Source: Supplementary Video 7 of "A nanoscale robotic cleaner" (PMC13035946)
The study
The authors build micrometre-scale and smaller robots, transparent silica discs (1.5 µm microrobot, 0.92 µm nanorobot) with embedded gold nanorods. An unfocused near-infrared laser (about 980 nm) drives them in water. Linear polarization sets the robot's orientation and its axis of motion; brief circularly polarized pulses are used for turns. They test how the robots interact with bacteria.

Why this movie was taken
It is one of two demonstrations with a robot moved through a bacterial suspension. The study uses rod-shaped Escherichia coli and spherical Staphylococcus carnosus; which are present here is not stated. The title card and file description say microrobot, but the main text says nanorobot, so the robot type is uncertain. Single panel, viewed through a 100× oil objective; no fluorescent marker is described. The blue dashed circle is the laser spot. Printed text gives laser state and polarization (arrow). The sample stage is also shifted during the experiment, so the whole field can move. Scale bar 5 µm. Camera 30 fps; playback speed is not stated and no clock is visible in the frames supplied.

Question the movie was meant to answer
How do the bacteria and the robot behave, inside and outside the laser spot, as polarization and stage position are changed?

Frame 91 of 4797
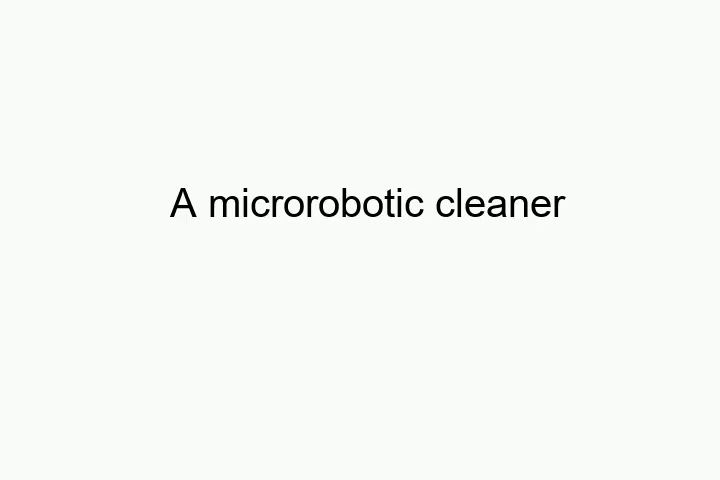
The system pairs living bacteria with a light-driven silica disc of about their own size, in water where viscosity dominates and motion stops almost as soon as the force does. The study uses two species. Escherichia coli is a rod a few micrometres long that can swim with rotating flagella, while Staphylococcus carnosus is a non-motile coccus of about 1 µm that only diffuses and often stays attached to its sisters after division. Cell shape and self-propulsion should show which is present.

The disc's gold nanorods interact strongly with near-infrared light. They probably propel it by scattering light unevenly to one side, while linear polarization exerts an aligning torque. Some light is also absorbed as heat, so bacteria could respond to contact, to flow dragged by the disc, to temperature gradients or to the light itself. Comparing cells inside and outside the spot, with the laser on and off, should help separate these, provided that whole-field stage shifts are not read as swimming or transport.

No biological state can be read yet, because this frame is only a title card, "A microrobotic cleaner". The name suggests that the robot gathers or clears cells, but that is the authors' framing and remains to be shown.

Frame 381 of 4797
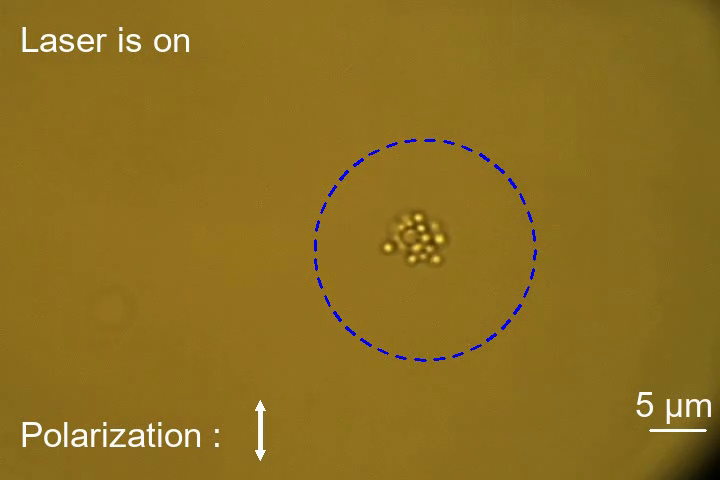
The robot is gathering cocci, and it briefly loses one and pulls it back. The bacteria are round and roughly 1 µm across, so they are probably *S. carnosus*, which cannot swim toward the disc. A faint elongated body hugging the robot's flank could be a short rod or two touching cocci. The larger ring among them, about 1.5 µm wide, fits the microrobot.

About a dozen cells already surround the disc when the recording opens, so their first capture is not shown. The group's excursion to one edge of the spot is shared by a coccus just outside its rim, so it is mostly a stage shift. That coccus has just dropped off the raft's trailing side. It falls back to about 6 µm from the raft's centre, then closes to the rim again in little over a second if playback is real time. Meanwhile a faint distant body is left behind by roughly 10 µm, so the coccus is drawn after the robot through the water. Another coccus joins on the leading side, and a third comes into focus beside the raft and merges.

Cells also shift places, which argues against firm adhesion. Flow or thermophoresis around the warmed gold is a likely pull, though light forces between particles could contribute.

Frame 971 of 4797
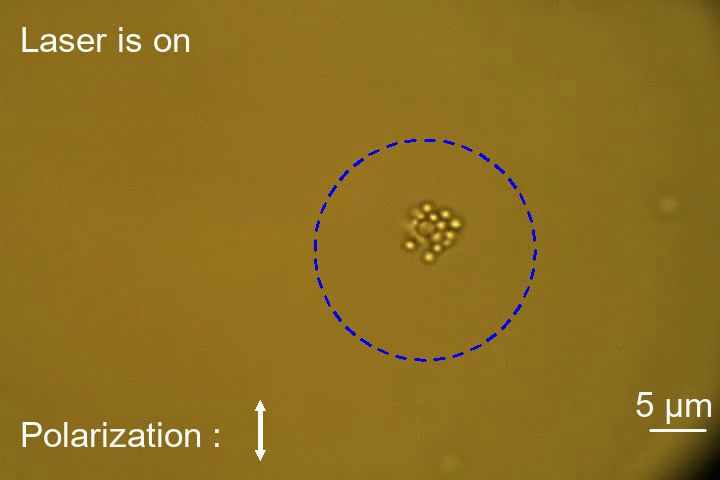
The robot is towing its raft through the suspension and sweeping up another coccus on the way. The raft strays a few micrometres within the spot and returns, while faint out-of-focus bodies drift past in one direction by roughly 30 µm in total. The operator is probably shifting the stage to keep a travelling robot in the light, so the raft's small displacement understates its travel, which runs across the unchanged polarization axis.

Midway, a coccus comes into focus ahead of the raft and closes from about 12 µm to the rim in little over a second at 30 fps. It settles beside the coccus already on that side, so the two form a neighbouring pair across a small gap from the ring-shaped robot. Towing therefore helps capture by carrying the pull into new water.

The grip has limits on the trailing side. Another coccus lingers there for about five seconds, blurred and 3-5 µm from the robot, and is briefly carried along. It then falls steadily behind without merging, probably because it lies at another depth or because drag exceeds the weaker pull at that distance. Held cells slide around the robot without scattering, which supports a loose, continuous attraction.

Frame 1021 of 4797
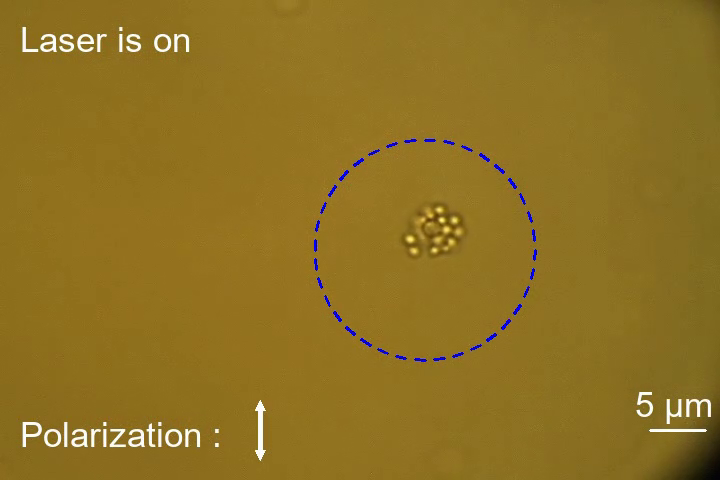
The raft is now rearranging more than it is travelling. Early in the interval the outer cocci on several sides shift the same way around the ring-shaped robot, by about 15-20°, as if the raft turned briefly as a unit. That shared turn then nearly stops, while one peripheral coccus keeps sliding around the rim until it lies beside its neighbour, leaving a small gap behind it. Cells that move both together and independently fit a shell coupled through water and held by a pull toward the robot, rather than a rigidly glued aggregate.

The cause of the turn is unresolved. A small realignment of the robot, uneven flow around it or thermal motion could each contribute; the round robot gives no visible orientation mark.

The robot and the blurred bodies outside the spot each shift only about a micrometre or less, so towing has slowed although the laser and polarization are unchanged. No clear capture or loss occurs: without strong drag, this says little about grip strength.

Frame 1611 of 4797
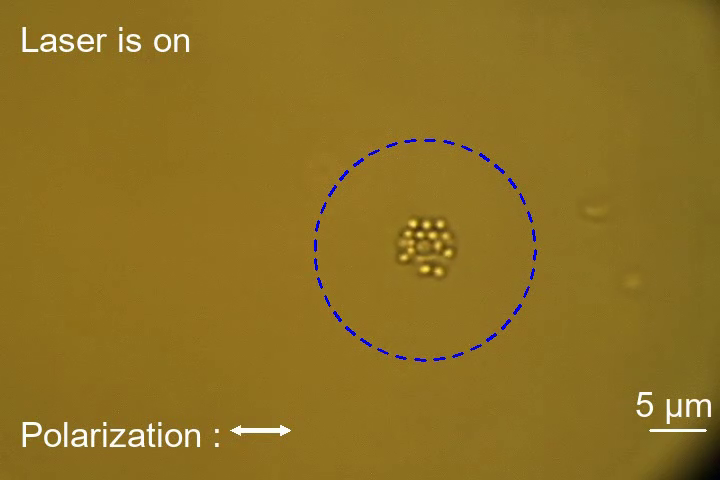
The robot redirects its tow after a 90° polarization change, and on the new course it sheds and recovers cocci. Its hold therefore does not depend on one fixed polarization direction. A brief circular pulse bridges the change. The shell turns about 45° in the displayed counterclockwise sense within roughly two seconds, turns further later, then partly swings back. Light torque on the robot, dragging water and cells with it, fits the first part. The neighbouring pair is carried around with the shell; because these cells reached the rim separately, they are held side by side by the pull and need not be sisters.

The raft now swings back and forth by nearly 5 µm across the new axis. Free bodies fall behind it by roughly 10 µm, so propulsion along the new course alternates with stage shifts that set the raft back.

Cocci string out on the trailing side. One projects, lies about 4 µm from the robot and blurs away. Another falls to about 5 µm, then is drawn back and rejoins the rim. Drag during towing and the inward pull are therefore closely balanced for the outermost cells.

The cocci finally settle into neat, near close-packed rows on one side, as expected for roughly equal spheres pulled inward but free to slide.

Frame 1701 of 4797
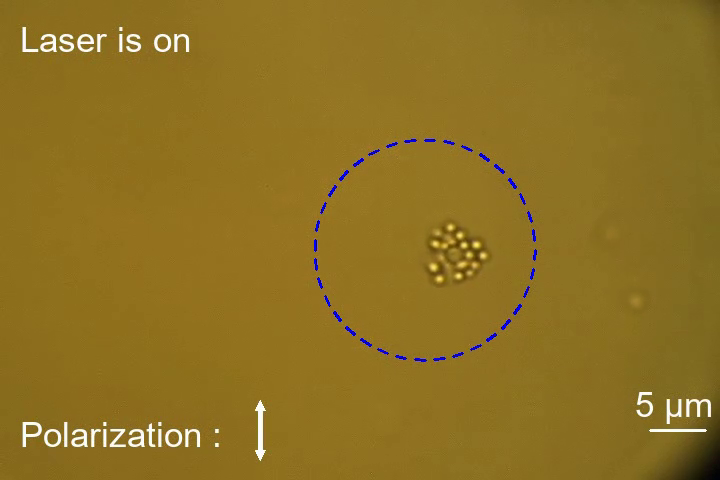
The raft turns largely as one body while probably taking on another coccus. The neighbouring pair travels about 65° around the ring-shaped robot, and cells on the opposite flank turn the same way. Roughly three-quarters of this turn precedes the displayed 90° polarization switch; it then slows and stops. Realignment to the new polarization therefore cannot explain most of it. Flow around the robot or an off-centre load could do so.

Meanwhile, a faint coccus appears beside the raft, draws closer and seems to merge into its rim, suggesting that the pull can recruit cells from another depth. The close-packed rows loosen into a more open shell, so that packing was only transient.

Before the switch, the raft moves about 1.5 µm across the polarization axis. Much of its later displacement may be stage motion, because the blurred bodies outside the spot also shift. No cell is clearly lost, so the hold survives this second switch too.

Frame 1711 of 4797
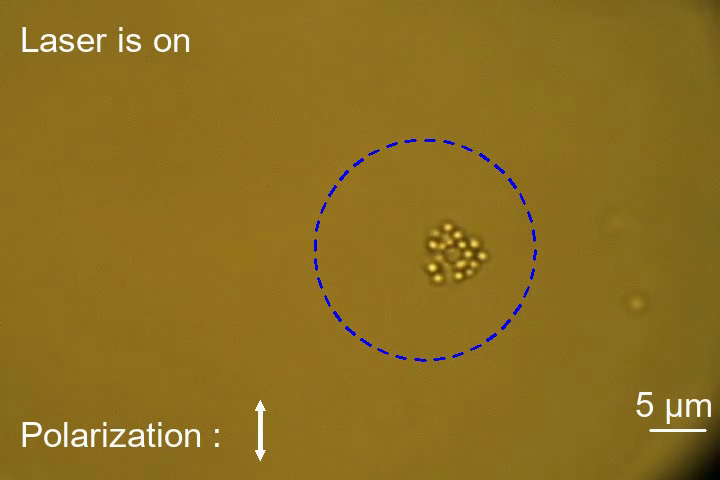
The raft is briefly holding its arrangement, with the cocci keeping the same neighbours around the ring-shaped robot and the neighbouring pair still set off by its small gap. The turn seen earlier has not resumed, and the whole group shifts only about 0.2 µm, too little to reveal steady towing under the present polarization.

Outside the spot, one faint body moves about 1 µm and dims, probably as it leaves focus, while another shifts only about 0.3 µm in a different direction. A single stage shift cannot produce both movements. They are probably mostly thermal: if playback is close to real time, a free coccus of this size would be expected to diffuse somewhat under a micrometre in this interval. The captured cells move much less relative to one another, consistent with the inward pull and crowding suppressing their diffusion. No cell is gained or lost.

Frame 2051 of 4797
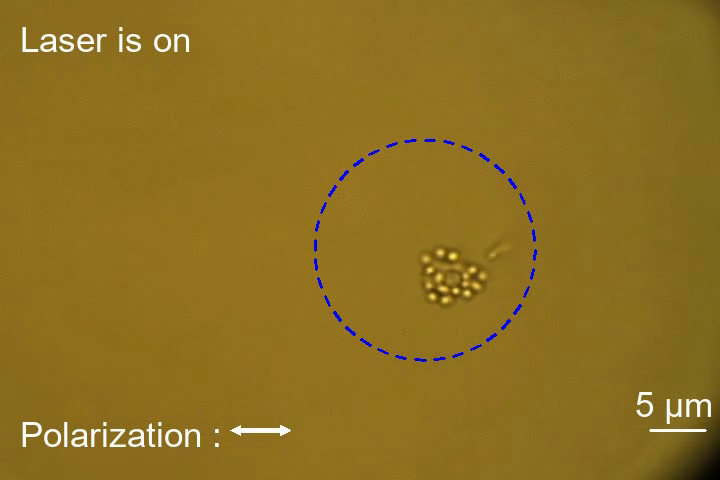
The robot is travelling through the suspension again and still recruiting bacteria, and a rod about 2.5 µm long now comes close, so the suspension probably also contains *E. coli*. Before the polarization switch, a coccus about 16 µm away and the rod about 14 µm away both close on the raft together, which means the raft is moving toward them across the polarization axis. This heading is opposite to its first long run under the same polarization, as expected if linear light fixes an axis of travel but not its sign. The coccus reaches the rim and stays. The rod stops within a few micrometres and lingers without merging or making any sustained run, so it may be non-motile or at another depth.

Around the 90° switch, which passes through a brief circular pulse, the neighbouring pair swings roughly 90-100° around the ring-shaped robot in the pulse's displayed clockwise sense, then nearly stops. The turn begins slightly before the pulse, but its size and timing fit the robot turning and dragging its shell through the water.

The raft then moves about 2 µm across the new polarization axis while the rod barely shifts, which favours redirected propulsion over stage motion. It soon pauses, with no clear cell loss.

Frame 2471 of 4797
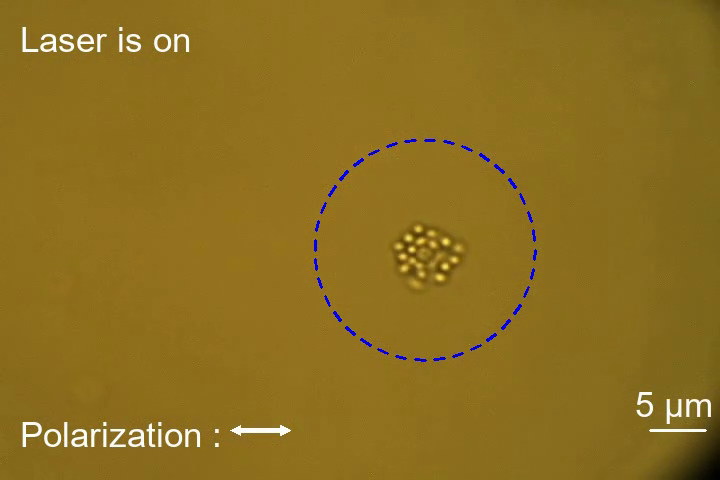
The robot gains three cocci but fails to keep the rod, so its capture is neither universal nor assured by contact. The rod's end reaches or overlaps the raft's rim, then separates and is left about 18 µm behind. Its path matches the drift of the free bodies, so it shows no sign of swimming. It may have lain at another depth, or drag on its longer body may have exceeded the pull.

Meanwhile the raft repeatedly advances 4-5 µm across the polarization axis and is set back in jumps that free bodies share. Propulsion therefore keeps carrying it forward while the operator re-centres the stage. The rod falls off the trailing side, while cocci arrive from the leading side and flank. A sharply focused coccus joins the leading rim first. A second, slightly blurred, joins later at a corner of the raft. A third starts as a defocused halo, sharpens as it nears and merges, so the pull or the flow that feeds it reaches cells at another depth.

In the second half the shell turns by about 90° without a polarization change, so such turns need no switch. One blurred newcomer now sits at the leading rim, probably at a slightly different depth.

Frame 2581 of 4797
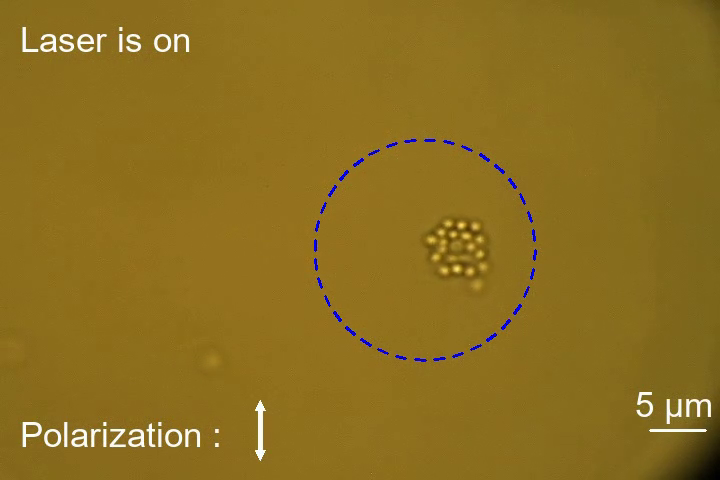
The robot redirects its towing after another 90° polarization switch. The raft and a free body first shift together by a few micrometres, probably a stage move. The raft then travels across the new polarization axis toward that body while the body moves the opposite way, so the gap between them closes by about 7 µm. One stage shift cannot do that, so this is stronger evidence for redirected propulsion. Both later jump the same way again, as if the operator were re-centring the robot.

The shell turns by roughly 50°, fastest around the brief circular pulse, in its displayed clockwise sense, and slowly afterwards. Because it was already turning the same way before the pulse, light torque on the robot can explain only part of the turn.

The blurred cell from the previous leading rim, if the same one throughout, first moves with the shell, then slides the other way toward the new trailing side. Drag could carry it there, while the inward pull keeps it at the rim. No cell is clearly lost.

An elongated body about 2 µm long lies tangentially beside the robot, inside the outer cocci. It could be a short captured rod or two touching cocci.

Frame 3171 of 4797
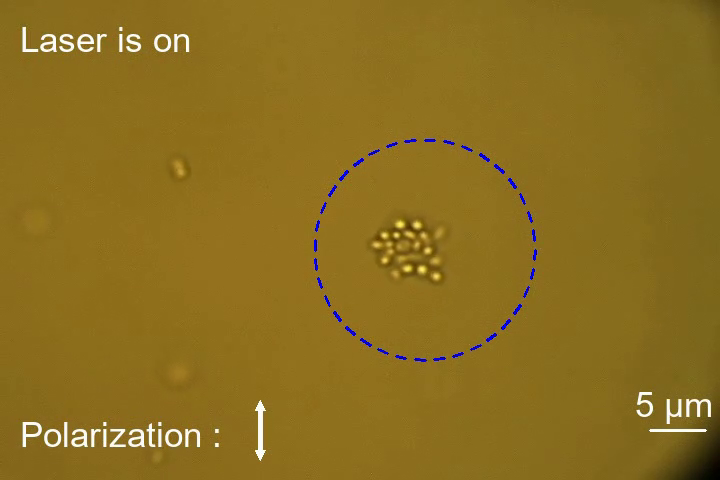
The robot tows its raft far through the suspension while the raft makes roughly one full turn without any polarization change. Free bodies first slip past by about 10 µm, the raft stalls and backs a little, then it runs more than 25 µm past a free coccus that stays about 9 µm to its side and is not captured. All this travel is across the polarization axis, and within the spot the raft only strays toward one edge and back, so propulsion largely cancels stage motion.

The elongated body moves around the robot flank by flank, slowly at first, faster midway and slowing near the end. It stays tangential in the inner layer, suggesting a stable unit: a short captured rod or attached sister cocci. The turn cannot be one realignment to the light axis, and it continues through the fast towing. Torque from drag on a lopsided load, or uneven flow around the robot, is likelier.

Meanwhile, a blurred coccus on the leading side closes its gap to the rim from about 3.5 to 2 µm while following the raft, then is no longer separate, so it probably joined. The raft now has two uneven layers, and its outline deforms without clear loss.

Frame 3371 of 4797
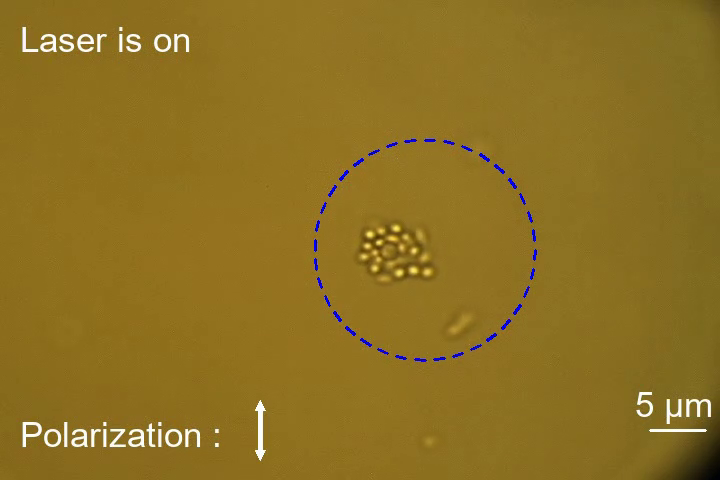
The robot tows its raft at least 20 µm past the free bacteria, across the unchanged polarization axis, then nearly stops relative to them. Free bodies at several depths stream past together while the raft only wavers a few micrometres, as expected if propulsion largely cancels stage motion. Late on, the raft and a body outside the spot hardly separate, although the displayed light settings are the same. Propulsion has probably weakened or changed heading, perhaps through the robot's tilt or uneven load.

A blurred coccus meets the leading side. As the free drift fades, it still moves about 1 µm farther toward the raft than other bodies, modest support for a pull, though diffusion could contribute. It is then no longer separate, so it probably joined the rim.

A rod outside the raft also comes nearer, from about 11 to 9 µm from the robot, without contact. A short rod-like body passes about 7 µm away uncaptured.

The shell tilts only slightly, so the earlier full turn has not continued. No cell is clearly lost.

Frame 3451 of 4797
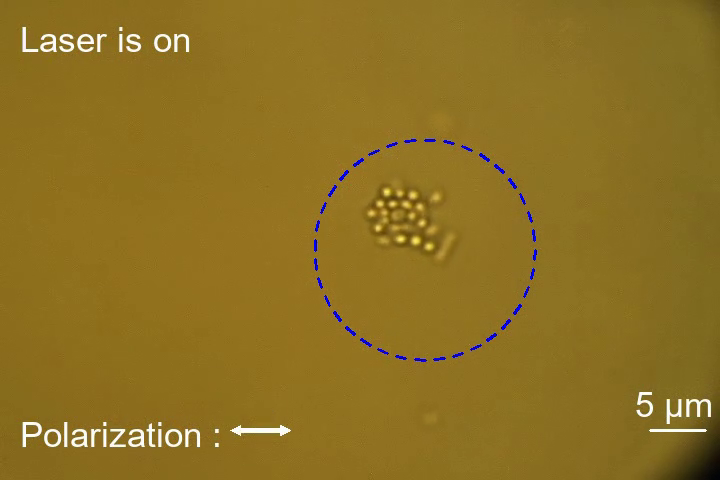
The robot draws the rod in to its rim, so capture is not restricted to cocci, although contact is too recent to show a lasting hold. The rod's centre closes from about 9 to 5 µm from the robot, first moving roughly 4 µm toward the raft while a free body near the spot drifts differently. Stage motion therefore cannot explain this approach. Flow or thermophoresis toward the warmed gold is likely, though swimming is not excluded; no sustained run is evident. The rod turns as it comes in and ends nearly tangential to the raft, beside an outer coccus.

The polarization switch passes through a brief circular pulse. Much of the shell turns about 20° in the displayed rotation sense, starting slightly before the pulse, then stops and partly relaxes. Light torque on the robot may contribute by dragging water and cells.

The later 2.5 µm raft displacement is shared by free bodies, so it is probably mostly stage motion; redirected towing is not yet clear. One coccus now projects slightly from the rim, but none is clearly lost.

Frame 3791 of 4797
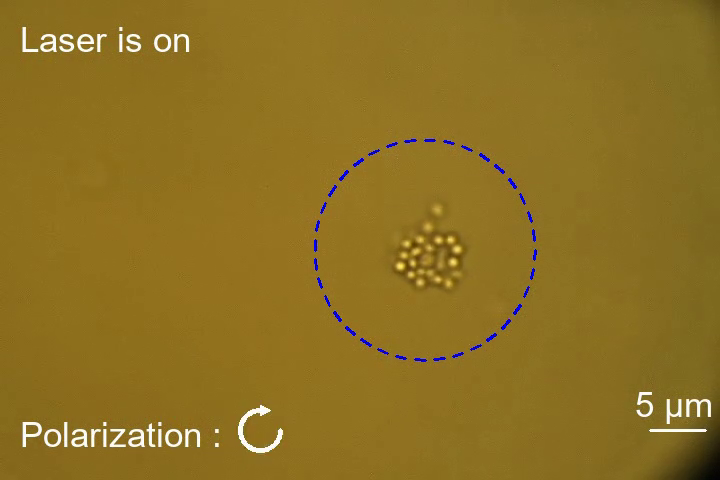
The raft turns through about three-quarters of a circle after a second circular pulse, and loosely held cells are shed, recovered or lost on the way. The pulse comes early and returns to the same linear axis. Cocci and the elongated body sweep about 130-140° in its displayed clockwise sense over the next four seconds, faster than just before, then continue more slowly. The pulse therefore probably drives the fast part, as if meant to turn the robot, while slower turning persists under linear light.

A free coccus on the far side closes from about 9 µm and merges. The rod stays outside the rim, nearly tangential and slightly blurred, and is carried from one flank to the other. It then fades and can no longer be distinguished, so it may have left focus or been lost; a durable hold is unproven.

The raft then tows past another free body, which approaches by about 8 µm and slips by uncaptured. Two blurred cocci peel off the trailing rim, to about 4 and 9 µm from the robot. Both are then drawn back together to about 3 and 4.5 µm, the nearer reaching the rim. One stage shift cannot do this, so drag strips the outer layer and the inward pull recovers it.

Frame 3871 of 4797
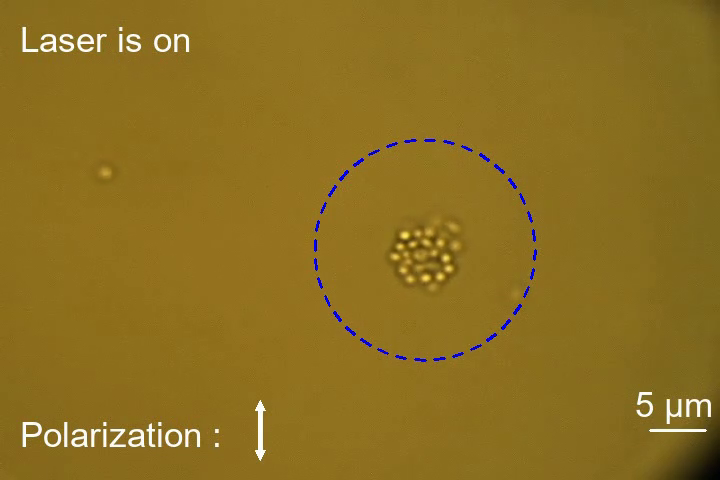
The raft turns as a largely coupled shell after the circular pulse, while the outlying coccus is drawn toward its rim. The elongated body keeps its tangential place and moves from one flank to beneath the robot, and outer cocci turn with it by about 65-75°. The turn follows the sense of the displayed circular light, but nearly all of it comes after linear polarization returns, and it slows late. Realignment of the robot to the new axis, dragging water and cells with it, fits this timing. Torque already present before the pulse could also contribute.

The nearer recent arrival travels around the rim with the shell. The farther one turns only about half as much and its distance from the robot falls from roughly 4.4 to 3.7 µm, with some wavering. It is probably joining a loosely coupled outer layer, perhaps at a slightly different depth, since it remains blurred.

The raft wanders about a micrometre and the free bodies also move little, so neither sustained towing nor a large stage shift is evident. No cell is clearly lost.

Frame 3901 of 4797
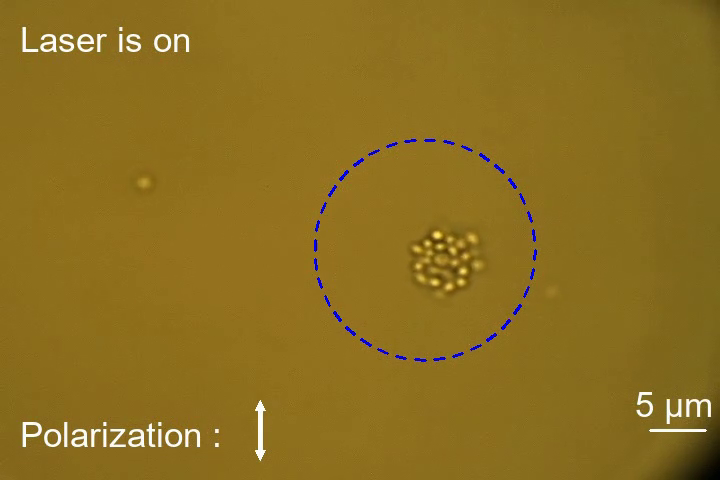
The robot probably resumes towing its raft across the unchanged polarization axis. The raft and the two free bodies on opposite sides first hold roughly still, then jump the same way, as expected for a stage shift. The raft lags in that jump and afterwards moves back more than they do. Once movement begins, it therefore travels about 2 µm relative to both bodies, which neither stage motion nor a single free body's diffusion would readily explain.

The shell also turns by roughly 25-30°, so the slowing noted before was not a final stop. Late realignment after the circular pulse could contribute, as could an off-centre load. The elongated body tilts with its neighbours but stays beneath the robot.

The farther recent coccus turns only about 10° and closes from about 3.7 to 3.3 µm, supporting a loosely coupled, still-tightening outer layer. One very faint cell beside it soon becomes indistinct, so it may have merged or left focus; no other loss is evident.

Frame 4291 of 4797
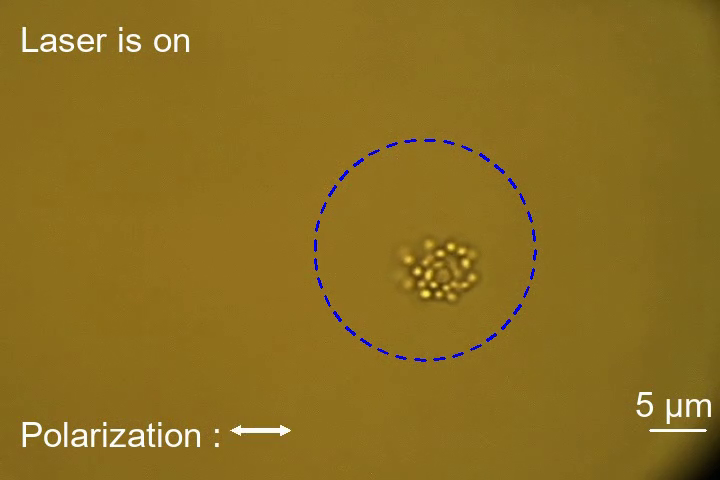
The robot now tows its raft clearly across the polarization axis and captures a coccus it has been approaching. Early on, both free bodies move the same way relative to the raft by about 12-14 µm, too far and too consistently for diffusion. The raft and remaining body then jump back together, probably a stage re-centring, before the gap closes again. That body comes within about 6 µm, first blurring and then sharpening, and covers the last 3 µm to the rim in roughly a second. There it stays and turns with the shell, so it was probably pulled in through depth as well as sideways.

The outer cocci string out on the trailing side during this run. One, if the same cell throughout, stretches from about 3.7 to 4.6 µm from the robot, leaving a visible gap, then sits near 3.6 µm once the raft re-centres. Drag apparently loosens the weakest-held layer, but the pull can recover it.

The whole raft also turns about 220° clockwise, nearly all before the polarization switches. The elongated body goes from beneath the robot, over one flank and the top, to the other flank, and the blurred outer cells swing from the trailing to the former leading side. The raft's small shift after the switch cannot yet show redirected towing.

